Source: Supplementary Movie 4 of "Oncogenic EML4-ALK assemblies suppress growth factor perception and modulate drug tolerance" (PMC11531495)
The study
The authors use optogenetics and live imaging to study how the fusion oncogene EML4-ALK, which forms cytoplasmic protein assemblies, affects signalling from receptors such as EGFR to ERK in human cancer cells, and what ALK-inhibitor drugs do to it.

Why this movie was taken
To follow ERK activity in live STE-1 cells (EML4-ALK variant 1 lung cancer line) with no growth factor added by the experimenters. Cells stably express ErkKTR-mRuby2 (grey), a reporter that leaves the nucleus when ERK is active: nucleus darker than cytoplasm means higher ERK activity, nucleus brighter means lower. Four panels, left to right: DMSO (control); ALKi (crizotinib, 1 µM); ALKi + EGFRi (erlotinib, 1 µM); ALKi + MMPi (marimastat, 10 µM; blocks the metalloproteases that release EGFR ligands from cell surfaces). Drugs were added immediately before imaging, in medium with 2% serum. Spinning-disk confocal, 20x, one frame every 5 min; printed clock in hh:mm, 00:00 to 21:30. Scale bar in the first panel, length not stated.

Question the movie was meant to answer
How does ERK activity in individual cells behave over time with and without the ALK inhibitor, and does blocking EGFR or metalloproteases alter it?

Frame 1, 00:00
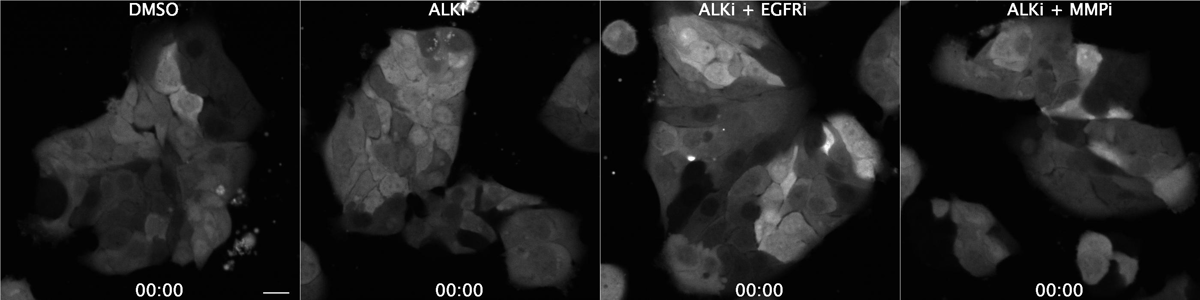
STE-1 lung cancer cells are driven by EML4-ALK, a fusion kinase whose EML4 part clusters it into cytoplasmic assemblies. From other work, these take up GRB2 and SOS, feeding RAS, RAF, MEK and ERK without any ligand and suppressing transmembrane receptors that need the same adaptors (PMC12247869). The assemblies may thus both sustain ERK and blunt EGFR's response to ligand. Ligand can come from neighbours, whose metalloproteases cut EGFR ligands from the membrane, and perhaps from serum. Crizotinib should remove the ALK drive; erlotinib and marimastat then test whether any remaining ERK activity needs EGFR and ligand shedding.

At time zero the drugs have only just been added, so no panel should yet show a drug effect, although handling and fresh medium could themselves have raised ERK. The cells sit in cohesive, epithelial-like islands, close enough to exchange short-range signals. In all four panels some nuclei are distinctly darker than their cytoplasm, so ErkKTR is exported and ERK is active there. Elsewhere the contrast is weak, suggesting lower or intermediate activity. Whole-cell brightness reflects reporter expression, so only the nucleus-to-cytoplasm comparison within each cell counts. One frame cannot distinguish steady signalling from pulses or a passing response.

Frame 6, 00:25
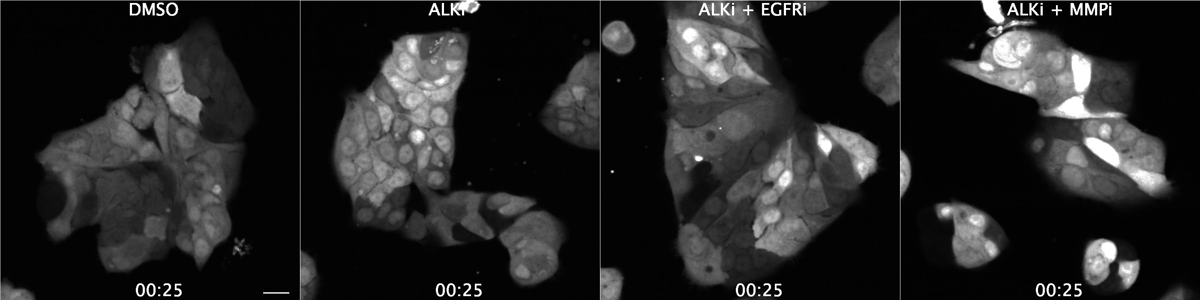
ERK activity falls within minutes in every panel, most widely where crizotinib is present. In ALKi and ALKi + EGFRi, ErkKTR starts moving back into nuclei around 00:10, clearly in many cells by 00:15, and by 00:25 many nuclei outshine their cytoplasm. In ALKi + MMPi, nuclei that began dark first match the cytoplasm and then exceed it; the sudden whole-cell brightening at 00:25 is probably an acquisition or display change, so only the ratio counts.

DMSO cells move the same way. Two nuclei that began at 0.56 and 0.74 of their cytoplasm reach 1.03 and 1.25 by 00:25, and no dark nucleus I can follow stays dark. Part of the early fall is therefore not caused by ALK inhibition; handling or fresh serum probably raised ERK briefly in all cells, and that response is fading. Many DMSO nuclei nevertheless stop near parity, whereas crizotinib drives more of them well above it.

Crizotinib's share is probably the loss of phosphotyrosine docking sites for GRB2/SOS, after which RAS-GTP is hydrolysed and phosphatases strip MEK, ERK and the reporter. Erlotinib and marimastat add no obvious further fall, but one field each cannot exclude it.

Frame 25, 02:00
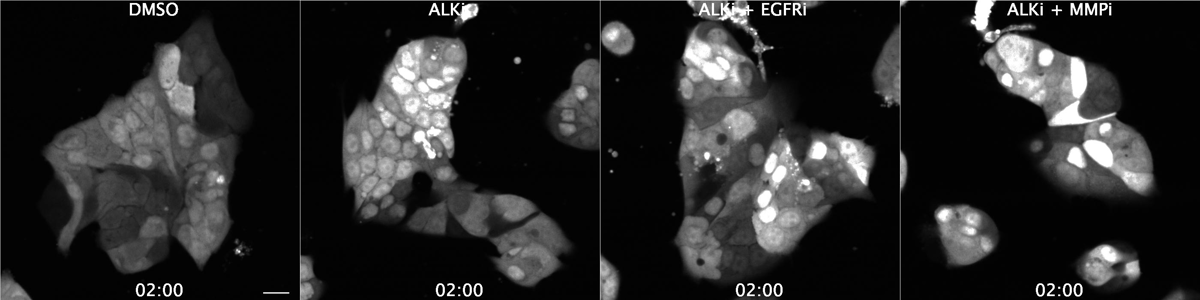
Crizotinib now holds most cells at low ERK, but under ALKi alone a first brief reactivation has already come and gone. Around 01:25 a cell in the middle of the island breaks into bright granules, and at least four nuclei beside it turn dark; one drops from 1.16 of its cytoplasm at 01:15 to 0.64 and refills over the next 10 to 20 minutes. Nuclei farther away stay bright. In other epithelia, dying cells raise ERK in neighbours through metalloproteases and EGFR (PMC11308913), so released ligand is a good candidate, acting on cells no longer restrained by active ALK. The link is only spatial so far.

In ALKi + EGFRi, the large nucleus that barely exceeded its cytoplasm at 00:25 clearly outshines it by 00:40 and stays high; a cell granulates there around 01:40 without a ring of dark nuclei. ALKi + MMPi nuclei also stay bright. DMSO nuclei keep gaining reporter until about 00:45, then remain mixed, many near parity.

The drugged islands also pull in: by 02:00 they cover roughly 80% (ALKi), 75% (with erlotinib) and 65% (with marimastat) of their starting area, against about 90% for DMSO. ALK loss may weaken protrusion and adhesion, though crizotinib also inhibits MET.

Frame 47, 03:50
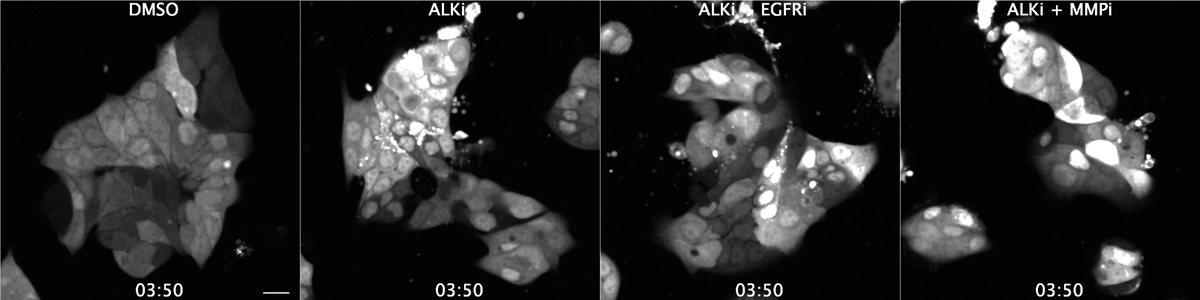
Cells treated with ALKi alone keep reactivating ERK in short local bursts, each beside a cell that is breaking up. At 02:05 a cell blebs at the edge of the bridge joining the two parts of the island, and several nuclei around it turn dark until about 02:15. At 02:15 to 02:25 a second burst appears mid-island: about six nuclei darken, one from 1.27 to 0.82 of its cytoplasm, as a cell among them shatters into bright fragments. Most are bright again by 02:35 to 02:40. At 03:50 a third burst follows a cell that granulates near the top from 03:45; a nucleus close by falls from 1.16 to 0.70.

The onset takes one or two frames and the loss little longer, as expected for a pulse of ligand acting on a pathway that phosphatases quickly reset. Bright fragments remain long after the nuclei refill, so crowding by debris does not explain the contrast.

I see no comparable patches with erlotinib or marimastat, where the traceable bright nuclei persist although fragments accumulate too, including at the ALKi + MMPi island's edge from 02:55.

In ALKi + EGFRi, a flat bridging cell rounds up between 02:55 and 03:15, opening a gap in the island, probably as weakened adhesion yields to contraction. DMSO cells barely change.

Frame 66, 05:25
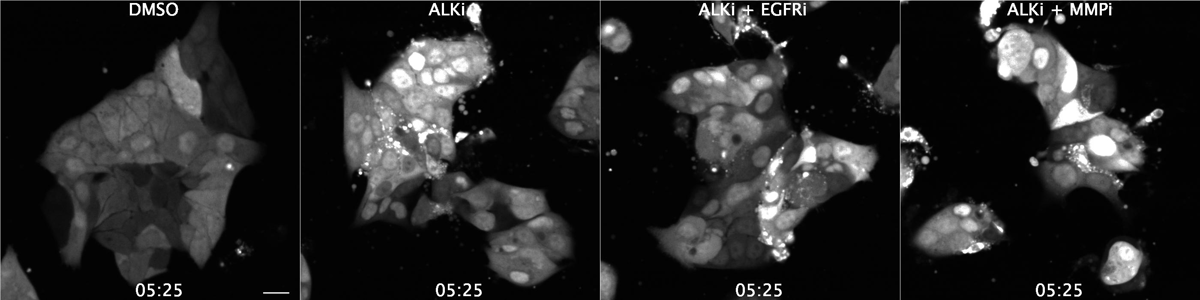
Cells under ALKi alone now show clearly that ERK reactivation is a short pulse tied to fresh cell breakdown. The nuclei darkened at 03:50 are bright again by 04:05. In the small neighbouring island, a nucleus at 2.6 times its cytoplasm at 04:10 falls to 0.53 at 04:20 and is back above 1.1 at 04:25, exactly as the cell next to it disintegrates. A further pulse starts at 05:10 below the mid-island debris, where a granulating cell lies between dark nuclei; by 05:15 to 05:25 a second cell has burst nearby and darkening has moved up to its neighbours, while the first nuclei recover.

Older debris lies beside nuclei that stay bright, so the signal is released around the time of breakdown. It is probably shed EGFR ligand, diluted or internalised before phosphatases restore the suppressed state.

Marimastat does not abolish this completely. In ALKi + MMPi a cell collapses at 04:35 to 04:45, and the large nucleus beside it falls from 1.66 to 0.82 at 04:40, then returns to 1.4 by 04:50. Residual shedding or membrane-bound ligand could do this. A cell breaking up at 04:20 in the small cluster produces no such response. In ALKi + EGFRi cells also fragment, by 04:40, without dark neighbours. DMSO cells show no such pulses.

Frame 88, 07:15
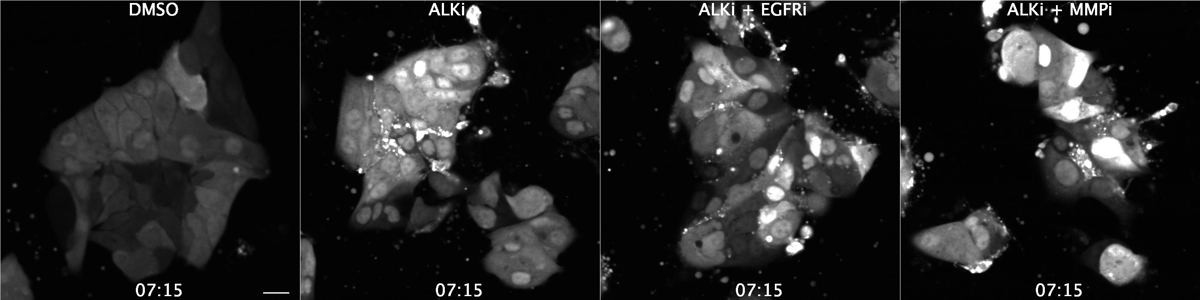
Under crizotinib alone, the pulse that was running at 05:25 ends and the island then stays suppressed. Beside the mid-island debris a nucleus at 0.89 of its cytoplasm at 05:25 passes 1.0 by 05:35 and reaches 1.3 by 06:00; its neighbours refill too. A pulse of about 20 minutes that needs no visible removal of the debris again points to a brief signal rather than contact with fragments. At 07:15 the oval nuclei there still outshine the thin rim of cytoplasm around them.

Not every breakdown triggers a pulse. A fragment forms at the upper edge around 06:45, yet the nearby nuclei stay bright, with at most a slight loss of contrast by 07:15. The dying cell may have carried little ligand, or shed it into the medium away from its neighbours.

In ALKi + EGFRi a cell at the lower left breaks up at 05:40 to 05:50 and another at the island's tip collapses to a wedge between 06:55 and 07:15; adjoining nuclei still outshine their cytoplasm in both places.

Marimastat is less clear. As a cell fragments between the two halves of the main island, a nearby nucleus drops from 1.47 at 06:30 to 0.81 at 06:45 and then stays near parity, so injury is as likely as an ERK pulse. DMSO cells barely change.

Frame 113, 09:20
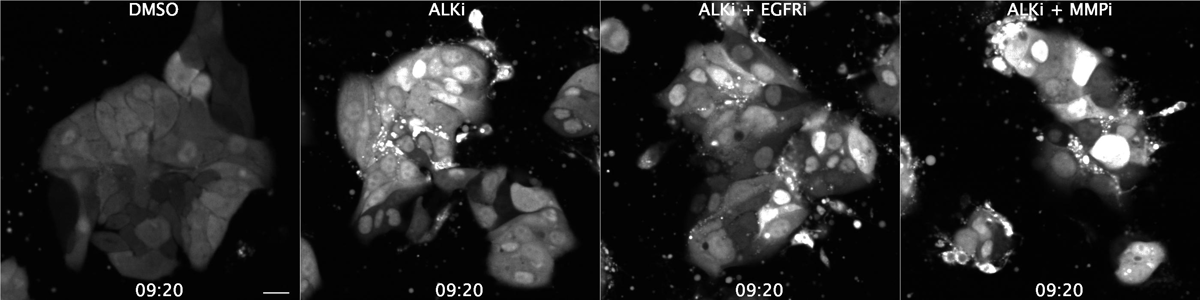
Crizotinib-treated cells remain ERK-suppressed, and under ALKi alone I find no fresh pulse in these two hours. The upper group keeps nuclei that outshine their cytoplasm, and the oval nuclei beside the mid-island debris stay brighter than their own narrow rims. Few cells break up here now, so the quiet spell fits a signal that depends on new breakdown rather than on old debris.

ALKi + MMPi offers a test of shedding. A large cell at the island's upper end blebs from about 07:55, is lobed and shrunken by 08:35 and vesicular by 09:20, yet the adjacent bright nuclei stay bright. Lower down, a nucleus beside older debris also keeps outshining its cytoplasm. Dying cells seem mostly unable to reactivate neighbours when metalloproteases are blocked, consistent with shed ligand as the main signal. The small separate cluster collapses between 07:55 and 08:20, so its earlier fading contrast may have reflected dying rather than ERK recovery.

With erlotinib, cells also fragment at the lower edge without a clear neighbour response. DMSO cells stay spread and cohesive; one bright cell detaches its edges and rounds up from 09:05, probably entering mitosis.

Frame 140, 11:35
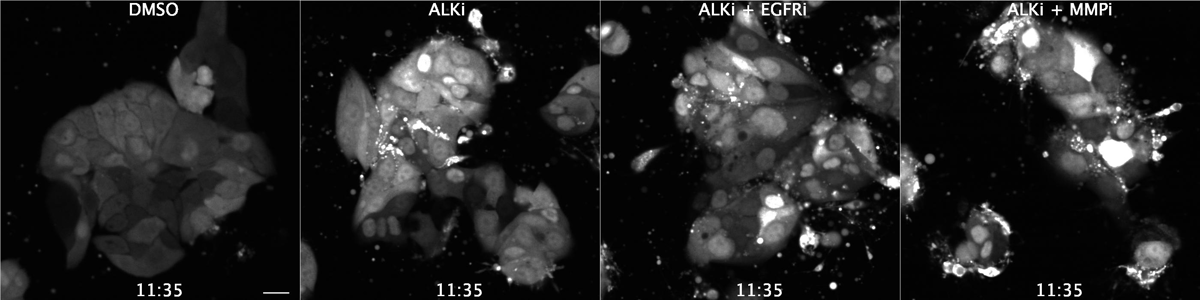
Cells under ALKi alone now show two pulses, the second the clearest so far. At 10:05 to 10:20 nuclei in and just below the upper group turn dark around a cell that condenses to a bright streak; one falls from 1.13 to 0.84 of its cytoplasm and is back by 10:30. At 11:00 a cell in the lower-right cluster becomes very bright and ragged, and within that one frame adjoining nuclei drop from about 1.1 to 0.54. The next nuclei follow at 11:05 and one farther out at 11:15, by when the first are refilling; they exceed their cytoplasm again by 11:20. The activity therefore spreads outward over about 15 minutes and lasts about 20 in each cell, as expected for a diffusing burst of ligand from the dying cell.

The inhibitors again separate death from response. In ALKi + MMPi the cell at the island's upper end breaks up between 10:05 and 10:30, and with erlotinib an elongated cell fragments between 10:35 and 10:50, yet adjacent nuclei stay bright.

DMSO supplies controls: at its lower edge one cell blebs apart at 10:00 and another bursts at 10:50, without darkening nearby nuclei, as if active ALK still blunts EGFR. The cell that rounded up divides by 10:05, so control cells are cycling.

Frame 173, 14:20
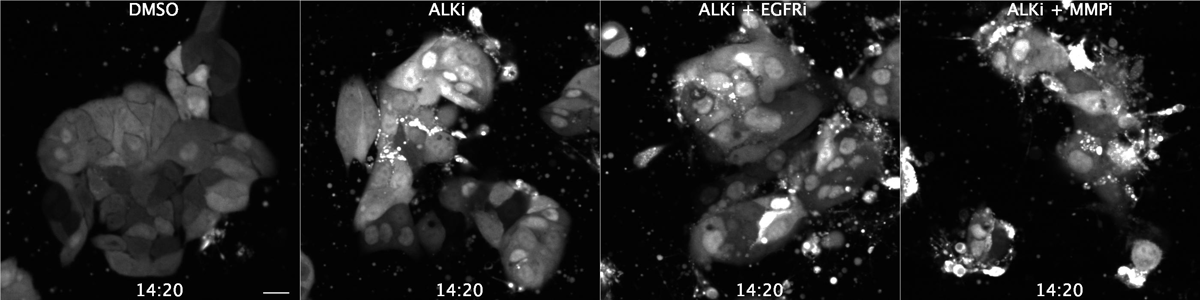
Cells under ALKi alone pulse twice more, each time around a cell that breaks up. At 11:45 a cell blebs along the upper rim of the lower-right cluster and the nucleus beside it turns dark, recovering by 12:00. At 12:55 a small cell wedged near the mid-island debris dissolves, and about five nuclei around it darken in one frame; two of them fall from 1.15 to 0.66 and from 0.97 to 0.64 of their cytoplasm and are back to about 1.1 by 13:05 to 13:10. Between pulses ERK returns to suppression rather than recovering.

In ALKi + MMPi, a very bright, compact cell in the lower island breaks into granules from about 12:00, yet the large nucleus next to it outshines its cytoplasm throughout. A second bright cell loses its tapered attachments between 13:00 and 13:25, probably as contraction tears weakened adhesions; its neighbours had too little contrast to judge. With erlotinib, most traceable nuclei stay bright while debris collects and the islands contract apart.

DMSO cells keep dividing. Two nuclei darken at 12:15 to 12:30, the cells round up by 12:50 and both have split by 13:25. ErkKTR can also respond to CDK1 (PMC7615346), so these dark nuclei may mark approaching mitosis rather than an ERK pulse.

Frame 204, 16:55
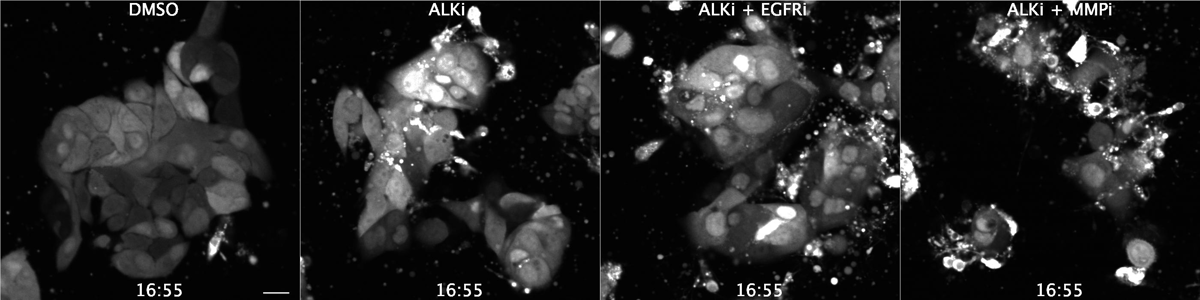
Under ALKi alone, ERK can still be switched on in short pulses 15 hours into treatment. In the upper group, the cell with the brightest nucleus stretches along the edge at 15:10 and smears into fragments by 15:20. In the same frame nuclei around it drop, one from 1.14 to 0.68 of its cytoplasm, and they are bright again by 15:25. The nucleus of a separate spindle-shaped cell to the side darkens later, at 15:20 to 15:30, so the signal may reach beyond the touching cells. Isolated cells in the lower part of the island also pulse, one at 15:40 and one at 16:40 to 16:45 (1.05 to 0.76 and back within 10 minutes), without a breaking cell I can identify.

With marimastat, an elongated cell blebs by 14:45 and collapses by 15:10, leaving a rounded, ring-like remnant, while the large nucleus further down keeps outshining its cytoplasm. The closest neighbours have too little contrast to judge, and one rounds up abruptly between 16:30 and 16:55.

With erlotinib, a cell below the upper island granulates from 15:30, yet nearby nuclei stay bright. This again supports a need for EGFR. DMSO cells show no comparable pulse.

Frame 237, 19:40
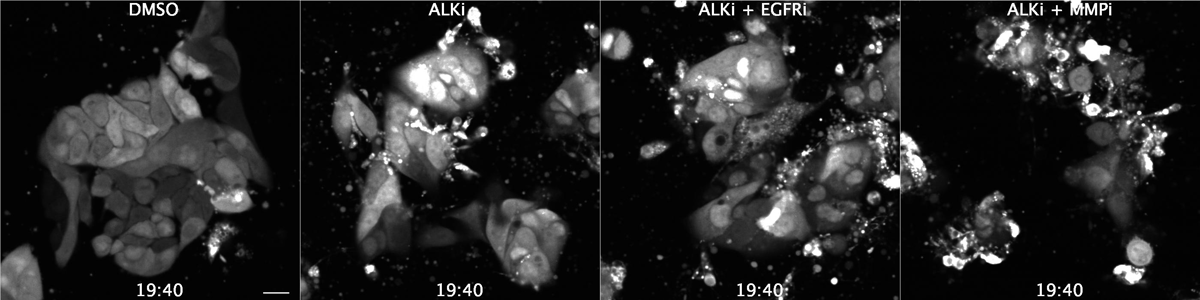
Under ALKi alone, the lower-right cluster fires another large ERK pulse. Between 17:00 and 17:10 a dim cell in its middle collapses to a small dark remnant, and nuclei around it turn dark: those touching it at 17:05, others across the cluster at 17:10. One falls from 1.01 to 0.66 of its cytoplasm and is level again by 17:30. The collapsing cell's place at the centre of the outward spread fits ligand released from it.

Smaller responses follow. In the lower part of the island a cell blebs at 18:10 to 18:20; a neighbouring nucleus darkens until about 18:35 and nuclei in the dim cells below lose their contrast, partly regaining it by 19:00. A round cell wedged between two elongated ones disintegrates from 18:25, and they close over its remains by 19:10. The compact upper group stays suppressed.

In DMSO an edge cell blebs and fragments from 19:05 without an evident neighbour pulse, consistent with active ALK assemblies blunting EGFR.

With erlotinib, a flat cell loses its nuclear contrast at 17:30 and is strongly vacuolated by 17:50, probably from stress or impaired endolysosomal traffic, while nearby nuclei mostly stay bright. With marimastat, few cells remain to judge.

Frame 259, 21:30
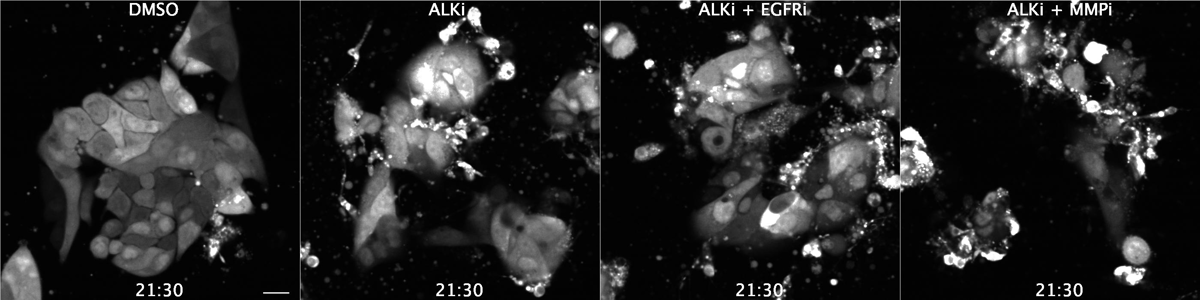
Under ALKi alone, ERK still pulses after 20 hours of crizotinib, now in both remaining clusters. In the upper group a cell at the lower edge turns vesicular at 20:05 and is cast off as fragments by 20:15. In the same frame a nucleus beside it falls from 1.13 to 0.67 of its cytoplasm and adjoining bright nuclei lose their contrast; they have refilled by 20:20. In the lower-right cluster one nucleus darkens at 20:55 as that side starts to bleb, and by 21:00 to 21:05 several adjoining nuclei are dark while a cell at the lower tip bursts. By 21:20 the contrast has faded. This cluster has now pulsed at 11:00, 17:05 and 21:00, so its cells stayed sensitive to neighbours' breakdown.

To the left, two cells separate and round up, and one blebs by 21:30, too late to judge any response.

With erlotinib, one very bright cell shows a darker oval by 21:10, perhaps a vacuole, an engulfed cell or its nucleus; surrounding nuclei stay bright. With marimastat, survivors are too few to test shedding further. DMSO cells remain cohesive, and one more divides at 20:15. Overall, the movie supports local ERK pulses after ALK block that need EGFR and depend largely on shedding.

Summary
In STE-1 cells, EML4-ALK assemblies probably sustain ERK through GRB2/SOS and RAS while restraining EGFR's response to ligand. At 00:00 many nuclei in all four panels were darker than their cytoplasm. ErkKTR returned to nuclei within 25 minutes everywhere, DMSO included, so part of this fall was probably a passing response to handling. Crizotinib-treated cells went further and most then stayed suppressed.

Under ALKi alone, small groups repeatedly reactivated ERK from 01:25 to 21:15, in at least a dozen pulses. Nuclei dropped within one or two frames, for example from 1.10 to 0.54 of their cytoplasm at 11:00, and refilled in about 10 to 25 minutes. Nearly all surrounded a cell that was breaking up, and the larger ones spread outward. This suggests that dying cells release EGFR ligand onto neighbours freed from ALK's restraint, with phosphatases then restoring suppression.

With erlotinib, cells died without clear neighbour pulses. With marimastat most deaths were also silent, but one neighbour pulsed at 04:40. Drugged islands contracted and fragmented, marimastat's most severely. DMSO cells stayed largely cohesive and divided, and their few deaths caused no pulse.

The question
Largely yes, in kind. ERK under DMSO stays steady with weak, mixed contrast after the first 45 minutes. With ALKi alone, ERK is low but interrupted by local pulses (01:25, 02:05, 02:20, 03:50, 04:20, 05:10, 10:05, 11:00, 12:55, 15:10, 17:05, 20:05, 21:00). Blocking EGFR or metalloproteases does not prevent the initial fall. Erlotinib appears to abolish the pulses: neighbours stay bright beside deaths at 05:45, 07:15, 10:40 and 15:30. Marimastat makes them rare: neighbours stay bright at 08:35, 10:30 and 12:00, but not at 04:40.

The evidence is one field per condition, with weak contrast in many cells, few marimastat survivors late on, and no nuclear marker for counting. Because DMSO shared the early fall, this movie alone does not give the size of crizotinib's effect on ERK. Ligand was not imaged. DMSO deaths at 10:00, 10:50 and 19:05 are too few to prove that ALK restrains EGFR. A companion movie's legend reports that a pan-caspase inhibitor does not reduce the pulses, so the breakdown that triggers them may not need caspases.

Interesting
1. Larger pulses travelled. At 11:00, 17:05 and 05:10 the nearest nuclei darkened first and others 5 to 15 minutes later, yet a fragment at the upper edge at 06:45 changed almost nothing. Diffusing ligand, or relay in which responding cells shed more, could explain the spread. I am confident of the order, not of the cause. Laser-killing single cells beside ErkKTR neighbours, with marimastat added only to the neighbours' side or with ADAM17-null neighbours, would separate these.

2. The 04:40 pulse under marimastat is clear (1.66 to 0.82 to 1.40 in 20 minutes) but single. Incomplete inhibition, membrane-bound ligand acting by contact, or strain from the collapsing neighbour could cause it. Adding erlotinib to marimastat and raising the marimastat dose would tell whether EGFR is involved.

3. Drugged islands shrank to roughly 65 to 80% of their starting area within two hours, against about 90% for DMSO, and later tore apart. ALK signalling may support adhesion and protrusion, but crizotinib also inhibits MET. Retraction is clear; its cause is uncertain. Lorlatinib, a selective MET inhibitor and traction-force imaging could separate these.

